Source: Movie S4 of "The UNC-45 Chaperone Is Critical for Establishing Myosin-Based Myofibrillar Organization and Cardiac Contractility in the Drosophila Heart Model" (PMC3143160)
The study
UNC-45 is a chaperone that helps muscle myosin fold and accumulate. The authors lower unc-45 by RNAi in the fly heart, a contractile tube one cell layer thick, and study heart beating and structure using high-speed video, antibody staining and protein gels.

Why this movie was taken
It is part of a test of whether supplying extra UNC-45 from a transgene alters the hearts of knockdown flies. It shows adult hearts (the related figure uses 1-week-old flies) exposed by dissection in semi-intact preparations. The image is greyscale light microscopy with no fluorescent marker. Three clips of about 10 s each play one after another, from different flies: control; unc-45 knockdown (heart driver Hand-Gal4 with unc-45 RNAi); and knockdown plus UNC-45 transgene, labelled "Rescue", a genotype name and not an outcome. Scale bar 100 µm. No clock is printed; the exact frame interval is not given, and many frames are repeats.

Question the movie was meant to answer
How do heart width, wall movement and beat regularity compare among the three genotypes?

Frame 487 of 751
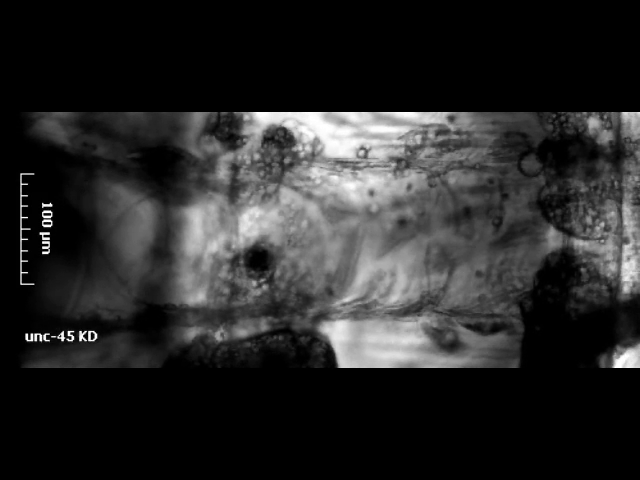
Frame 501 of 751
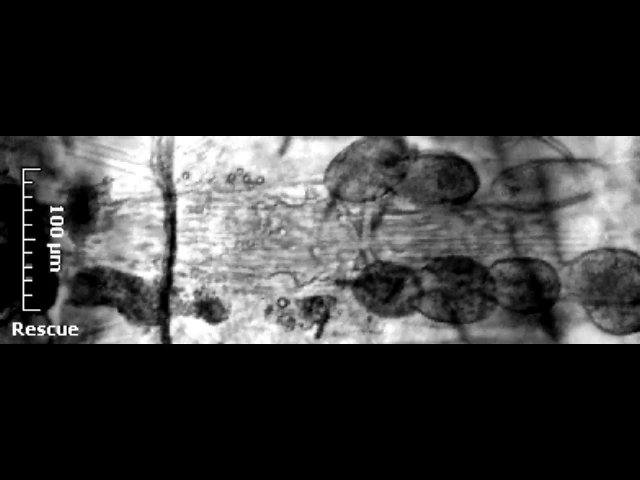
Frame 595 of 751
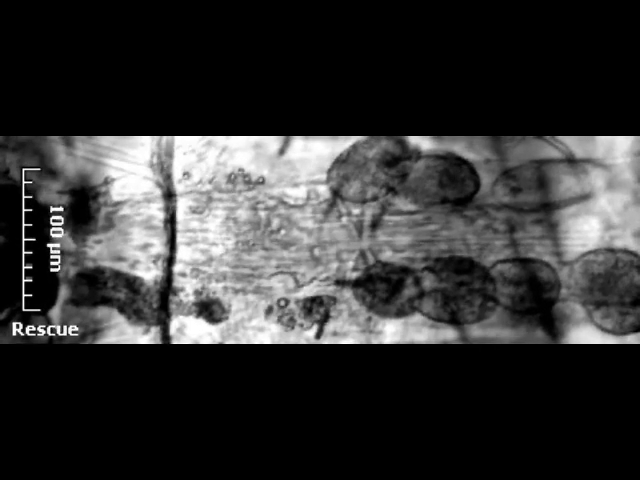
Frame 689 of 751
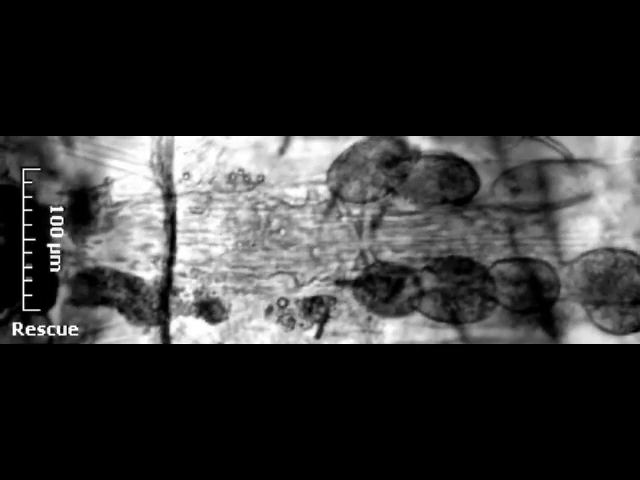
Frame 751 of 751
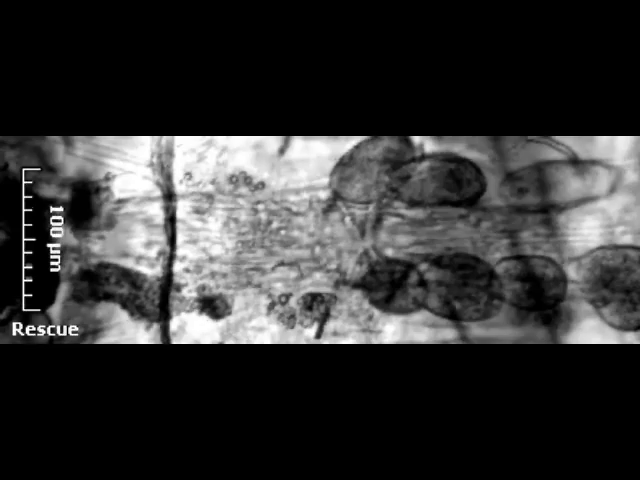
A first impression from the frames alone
Rescue beats come in groups whose intervals shorten until an early beat, then reset. Seen: the noted peaks (507, 525, 541, 551, 569, 580, 599, 615, 629, 639, 655, 669, 679, 697, 711, 731) give intervals of 18,16,10 / 18,11 / 19,16,14,10 / 16,14,10 / 18,14,20 frames. Every group but the last starts long, shortens step by step, ends with an early beat and starts long again. The irregularity is therefore patterned rather than random. Inference: a pacemaker that speeds up until an early beat resets it, or progressive conduction change (Wenckebach-like grouping), would give this order; random jitter would not. The notes described a 0.6, 0.6, 0.4 s pattern in only part of the clip.

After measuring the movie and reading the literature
Early beats start from the heart's other end
In one 10-second clip of one rescued fly heart, all four early contractions that closed the whole visible tube ran in the opposite direction from the other twelve, so the grouped rhythm looks more like interruption from a second starting site than one pacemaker speeding up until it resets.

What could not be tested comes first. There is one rescue clip of one fly, at every second frame, without voltage or calcium recording; the best direction measures were not run on the other movies. Any role of UNC-45 is untested.

The fly heart is a tube that contracts as a wave. The first reader saw beats in groups: intervals shorten, an early beat follows, then a long interval returns. The timing is right. A motion trace finds the same 16 full contractions within one frame, with intervals 18,16,10 / 18,11 / 19,16,14,10 / 16,14,10 / 18,14,20. A long interval follows each of the four full early beats. The step-by-step shortening is only suggestive: shuffle tests chosen after the fact give p from 0.005 to 0.10, and up to 0.40 when local beats are counted. The last interval was misread: at 719 the right end contracts and the left does not.

The explanation needs changing. In 4 of 4 full early beats (551, 580, 638, 679) the left narrows first and the right half is pulled leftward. In 12 of 12 other full beats the first pull is rightward, as it is in the three local or incomplete right-end events. That split is 1 in 3876 by chance, though chosen post hoc. So these early beats are probably not the last step of one accelerating pacemaker. A second starting site toward the left, followed by restart of the usual one, fits better, at about 75%. Its cause, and whether it fires by itself or is triggered by the preceding wave, are inference. Which end is anterior was not established.

Some measurements go against this. Short-interval events at 719, 740 and 751 keep the usual direction, so 4 of 7 short-coupled events are reversed. Intensity centroids misplace beats 638 and 711. Half-rise lags of early beats are near zero rather than clearly negative. In the S3 'after metamorphosis' clip, close-coupled beats do not reverse. No other clip shows the grouping. The S4 control keeps one sign in 11 of 11 beats.

The paper reports rescue arrhythmia as reduced yet above control, and its rescue M-mode shows a close pair followed by a long gap; no description of direction or grouping was found. Ectopic beats (PMC4087024, nearest), two beat directions (PMC12965717) and regional conduction failure (PMC6908436) are known in flies. What is left as new is their combination in one heart.

Decisive test: full-rate recordings of many rescue, control and driver-only hearts, scoring interval and direction of every beat, with calcium imaging at both ends.

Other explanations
1. One pacemaker speeding up until its own early beat. For: falling intervals; the right end itself shows 8-11 frame intervals late in the clip (719-751). Against: the 4 full early beats run the other way. About 10% as the whole explanation.
2. Wenckebach exit block of a fast hidden pacemaker. For: shortening then a pause under twice the shortest interval; one failed beat at 719; right-end spacing of 8-11 frames at the end. Against: no failed right-end movement in the earlier long gaps, and the short beats come from the other side. A driver outside the picture cannot be excluded. About 8%.
3. Chance order in an irregular rhythm. For: p from 0.005 to 0.4 by statistic and by whether local beats count; one heart. Against: it does not explain the direction split. About 40% for the gradual shortening alone.
4. Sampling, tissue drag or overlap with the previous relaxation. For: every 2nd frame only; ambiguous 638 and 711 by intensity. Against: kept frames differ; width and axial measures agree, 4 of 4. About 7%.
5. Effect of transgene or partial rescue: cannot be tested with one rescue fly.

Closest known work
Nearest opened: PMC4087024 counts ectopic (early) beats in adult fly hearts, rising with age, and cites the conical chamber as putative pacemaker for retrograde movement. Same: early beats. Left as new: the opposite direction of the early beats and their place in interval groups, in one unc-45 rescue heart.
PMC12965717 (opened): fly hearts alternate retrograde and anterograde beats under separate innervation. Same: two directions; differs: normal alternation, not single early beats.
PMC6908436 (opened): anterior and posterior segments at different rates through partial conduction block in a muscular dystrophy model; resembles the local beat at 719.
PMC10130661 (opened): review, conduction block on high-fat diet.
PMC3143160 (opened): source.
PMC12905712 (abstract only): human sinoatrial Wenckebach.
PMC6725498 (Dulcis and Levine 2005): tried, not available, so what it says on direction changes is unchecked.

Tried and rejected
Wenckebach exit block with a visible driver: no failed right-end movement in earlier long gaps. Apparent simultaneous start at the far right in early beats (intensity): judged to be axial pull, because width there was at rest at 549 and 677. Small left-edge humps (531-539, 605-611): slow, not tied to wall closure. Full-rate S4: not obtainable. S1 control direction: not used, the sign fades as the signal drifts. An exact match of prematurity and direction: rejected once local beats 719, 740 and 751 are counted (4 of 7 reversed).

